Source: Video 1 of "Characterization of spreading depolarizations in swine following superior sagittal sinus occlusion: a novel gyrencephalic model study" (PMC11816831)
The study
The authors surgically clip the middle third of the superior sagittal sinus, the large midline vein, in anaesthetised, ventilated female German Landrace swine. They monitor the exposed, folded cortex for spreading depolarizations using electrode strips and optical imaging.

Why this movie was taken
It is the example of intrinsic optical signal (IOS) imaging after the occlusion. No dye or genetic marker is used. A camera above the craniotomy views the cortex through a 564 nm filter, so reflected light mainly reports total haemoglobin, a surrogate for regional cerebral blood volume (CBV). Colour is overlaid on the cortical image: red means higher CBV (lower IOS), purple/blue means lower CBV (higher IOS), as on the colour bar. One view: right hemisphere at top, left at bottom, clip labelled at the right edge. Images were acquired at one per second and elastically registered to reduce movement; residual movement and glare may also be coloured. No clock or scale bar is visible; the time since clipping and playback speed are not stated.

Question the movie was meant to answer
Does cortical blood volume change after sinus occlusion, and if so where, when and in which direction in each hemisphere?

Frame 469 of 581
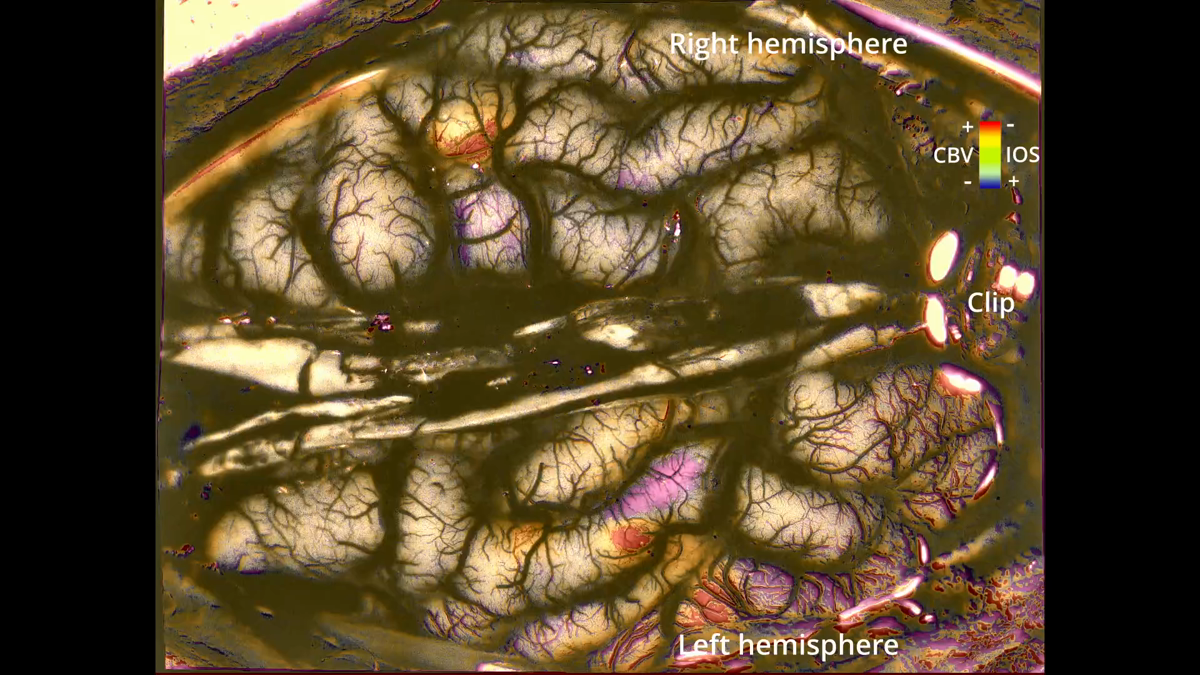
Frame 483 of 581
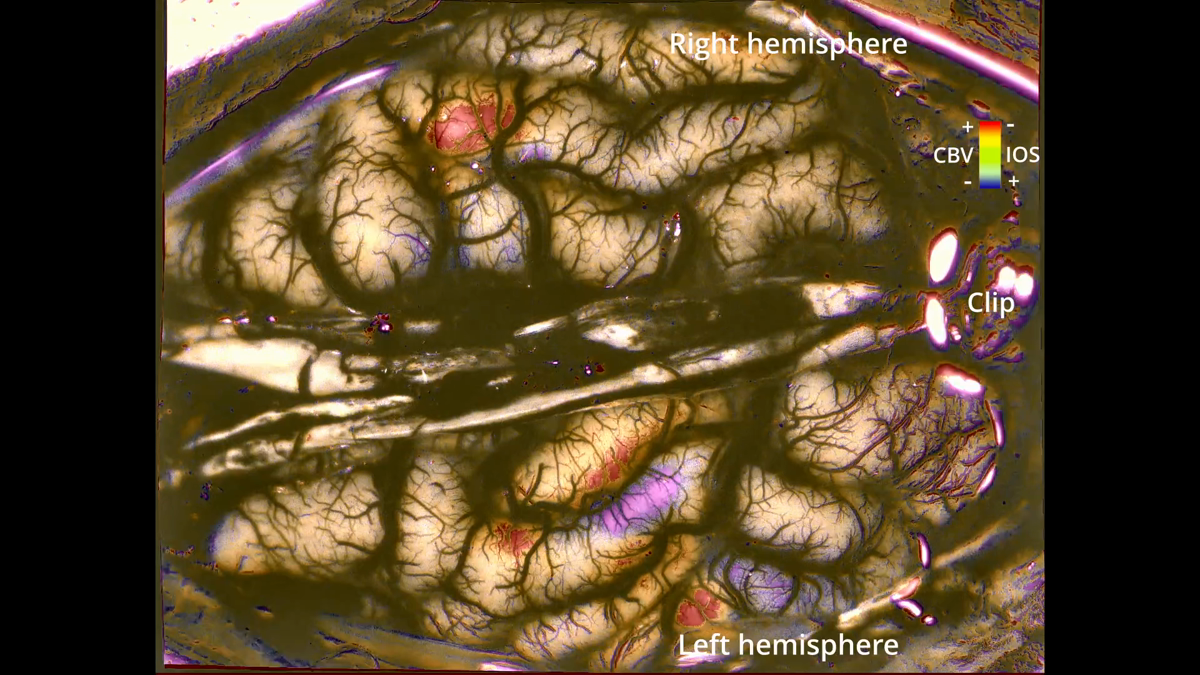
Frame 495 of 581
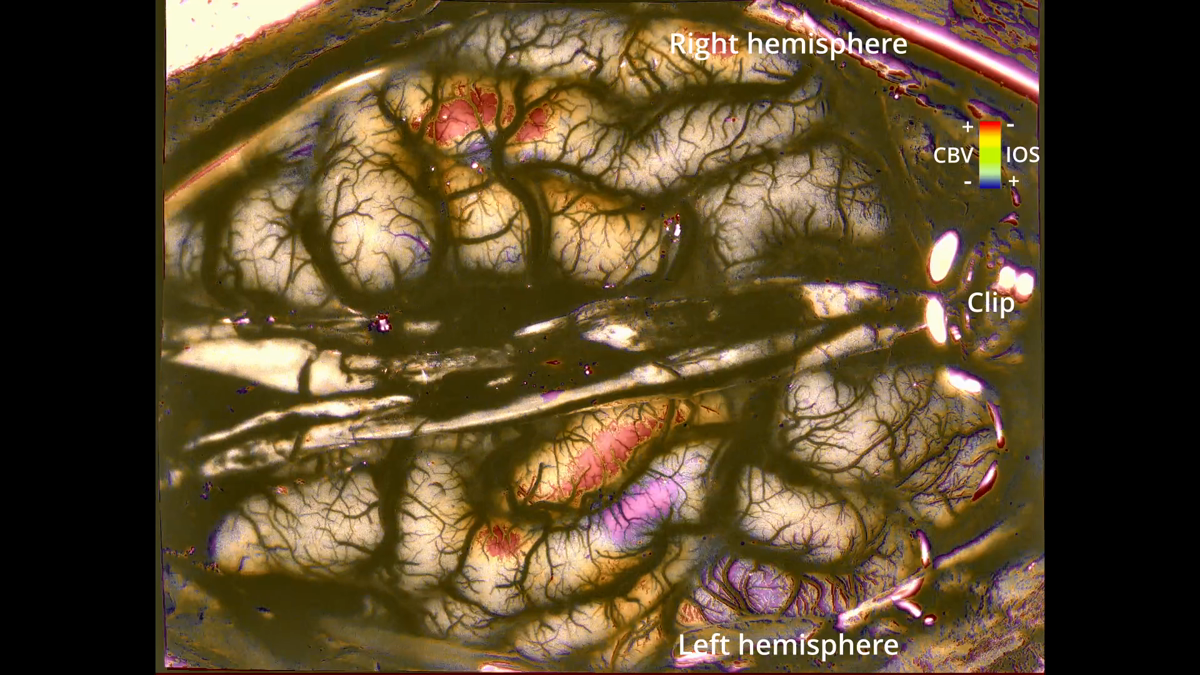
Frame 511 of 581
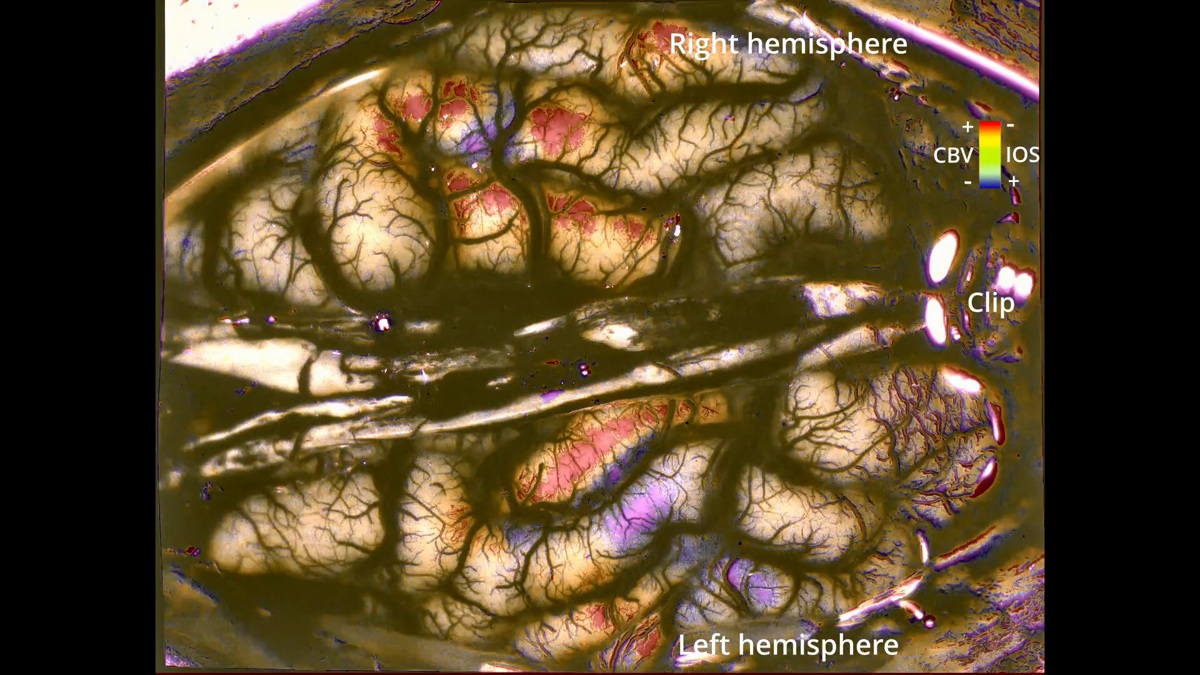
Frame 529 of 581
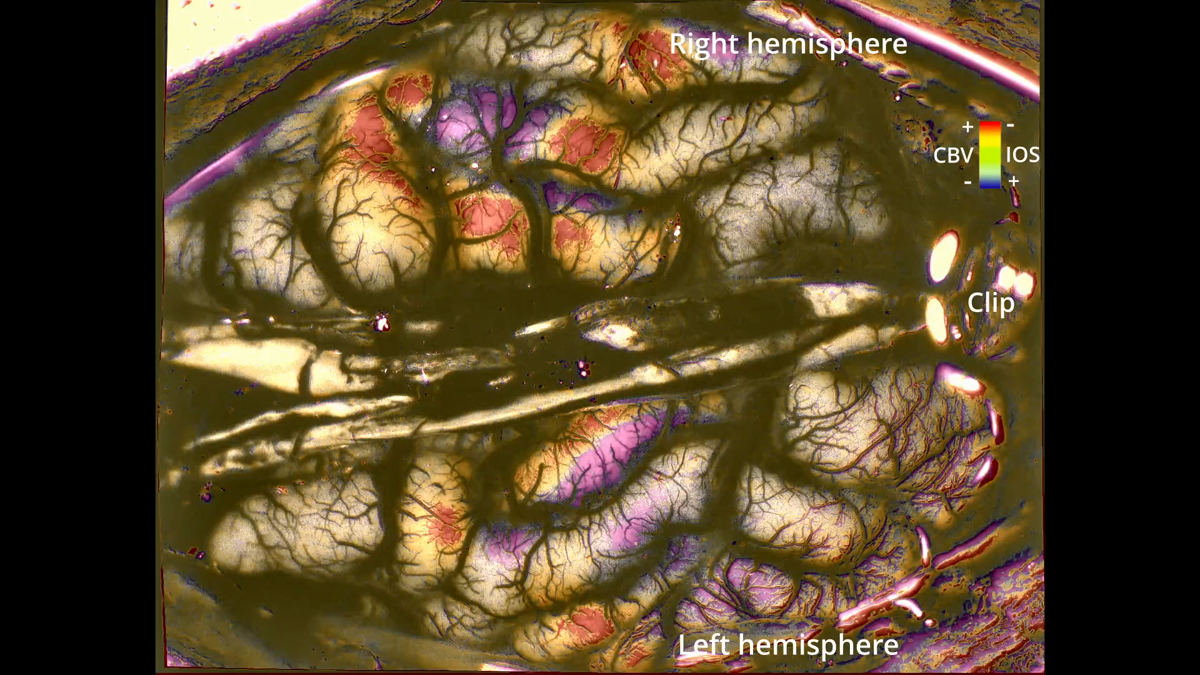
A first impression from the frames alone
A near-radial wave crosses several sulci with little visible delay. Seen: after a single patch (463-483), hyperaemia appears on several sides of a common core by 511, on at least four crowns at similar projected distances. Low volume then expands from the same core (529-563). Established knowledge: a wave confined to cortex must descend and climb each sulcal wall, which should delay it relative to a front on an open crown. Inference: the core may lie deep at a sulcal junction, so that fronts surface together. Otherwise potassium in subarachnoid fluid, or vascular signalling, may shortcut the sulci.

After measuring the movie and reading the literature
Ring-like brain wave is not one ring
In one pig brain after a large vein was clipped, a blood-volume wave that looks like one expanding ring had already come along a fold from the clip side, and while most neighbouring gyri lit up without extra delay, one lit up all along its edge at once, as a single ring would not.

Spreading depolarization is a slow wave that silences cortex and changes its blood content. On a folded brain it should go down and up each sulcal wall. The first reader saw a ring of high blood volume on several gyri and asked whether the wave skipped that detour. The decisive tests, cortical anatomy, depth electrodes and potassium sensors, are not available here, so the mechanism stays untested. Everything below is one event in one animal.

The ring is real as an image. By frame 511 warm patches surround a core, and low volume then fills it. Signals are well above noise.

The first reader was right about most boundaries: 5 of 7 nearest-lip pairs show no delay beyond crown speed, and one (D-E) is faster. The other 2 of 7, A-D and C-B, take about 1.5-2.5 times the expected time. Four regions fit a flat radial wave with no sulcal cost (R2 0.86). This goes against a uniform detour at every dark band.

The pattern is still not one ring from that core. A pulse comes earlier from the clip side along the lower bank of the long gyrus, peaking at frames 400, 413 and 450 and reaching the core at about 458-472, with a faint stretch in between. All six regions together fit a radial wave less well (R2 0.64). The clearest exception is the lip of gyrus C. Over 100 pixels its onset, peak and cooling each vary by only 8-9 frames, where a ring predicts 48-52. The right lip of gyrus D, by contrast, follows the ring by peak and cooling, though not by onset.

On the left, one bank is passed in order over about 45 frames, and the facing lip then peaks within 11 and cools within 14. Its onset is less simultaneous, 43 frames. So two long lips, one in each hemisphere, behave like a front coming up from a sulcus. Both were chosen after viewing.

The simplest reading is an ordinary cortical wave from the clip side, spreading freely over close crowns and surfacing from some sulci along their length. Which bands are deep is inferred; the slices in Fig 5 show deep folds but cannot be matched to this view. A deep branching point, as the first reader suggested, fits too. A local shortcut is neither shown nor excluded.

Waves on folded cortex, including radial ones, are already known. The paper prints this moment in Fig 3b and describes spread from the clip. What remains is arrival timing along two lips: a small, untested addition.

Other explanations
1. Deep source or branching at a sulcal junction, fronts surfacing together (the first reader's own inference). For: common core of low volume; flat radial fit of A, D, E, F (R2 0.86). Against: earlier clip-side pulse; A is swept from its lower edge upward. As primary origin 7%; as a hidden branching point of the arriving wave 40%, overlapping the main explanation.

2. Shortcut through fluid potassium. For: 5 of 7 boundaries without extra delay; D-E faster than crown speed. Against: A-D and C-B are slow at comparable gaps. Untested. 8%.

3. Vascular signalling across sulci. For: weak warm halo before the red front; left lip onset precedes its peak by about 20-50 frames. Against: the C cool edge keeps the same lip pattern as onset and peak. Untested. As cause of crossing 7%; as contributor to early warmth 30%.

4. Dark bands near the core are veins or shallow folds, so no detour exists there. Would explain the undelayed boundaries. No anatomy to test it. 50%, part of the main explanation.

5. C fed from the B-C sulcus independently of A. For: C early (-16) and its lip near-simultaneous. 50%, compatible with the main explanation.

6. Artefact. A brief change near frame 505 exists and overlay scaling hides amplitude, but ordered cool edges remain. Under 5%.

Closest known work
Nearest opened: PMC5602748 (passages). It models SD in human cortex along geodesics on a surface with gyri and sulci, and reports branching and departures from concentric spread, citing swine IOS videos. Same: SD as a wave on the folded sheet. Differs: electrode times, human. Left as new: arrival slopes along two sulcal lips in one swine IOS movie.

PMC7393358 (passages opened): says folding gives radial, spiral and reverberating waves, citing Santos 2014 (not opened). Same: radial waves in folded brain are known. Differs: its own data are lissencephalic.

PMC6572820 (passages opened): porcine SD in grey matter at 3-9 mm/min, to 2-5 mm depth. Same: SD below the visible surface. Differs: KCl-evoked, no lip timing.

PMC4735361 (passages opened): modelled effect of cortical geometry; sharp bends can block waves. Computational only.

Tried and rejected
Free-centre radial fit (R2 0.48-0.64) and planar fit (0.20-0.47) on six regions. Sulcal-penalty path model: recovers synthetic values 1, 2, 3 only roughly (0.8-1.25, 1.5-3, 2.5-3), and on real data gives 0.6 to 6 depending on regions, so not used as proof; its C-D fit is poor at every value (R2 at most 0.18). LSCI lip timing too noisy. Conversion to mm/min rejected: no scale or clock. Withdrawn from my first draft: that delays argue generally against a shortcut, since 5 of 7 boundaries show none; and 90-105 frames as a crossing time.

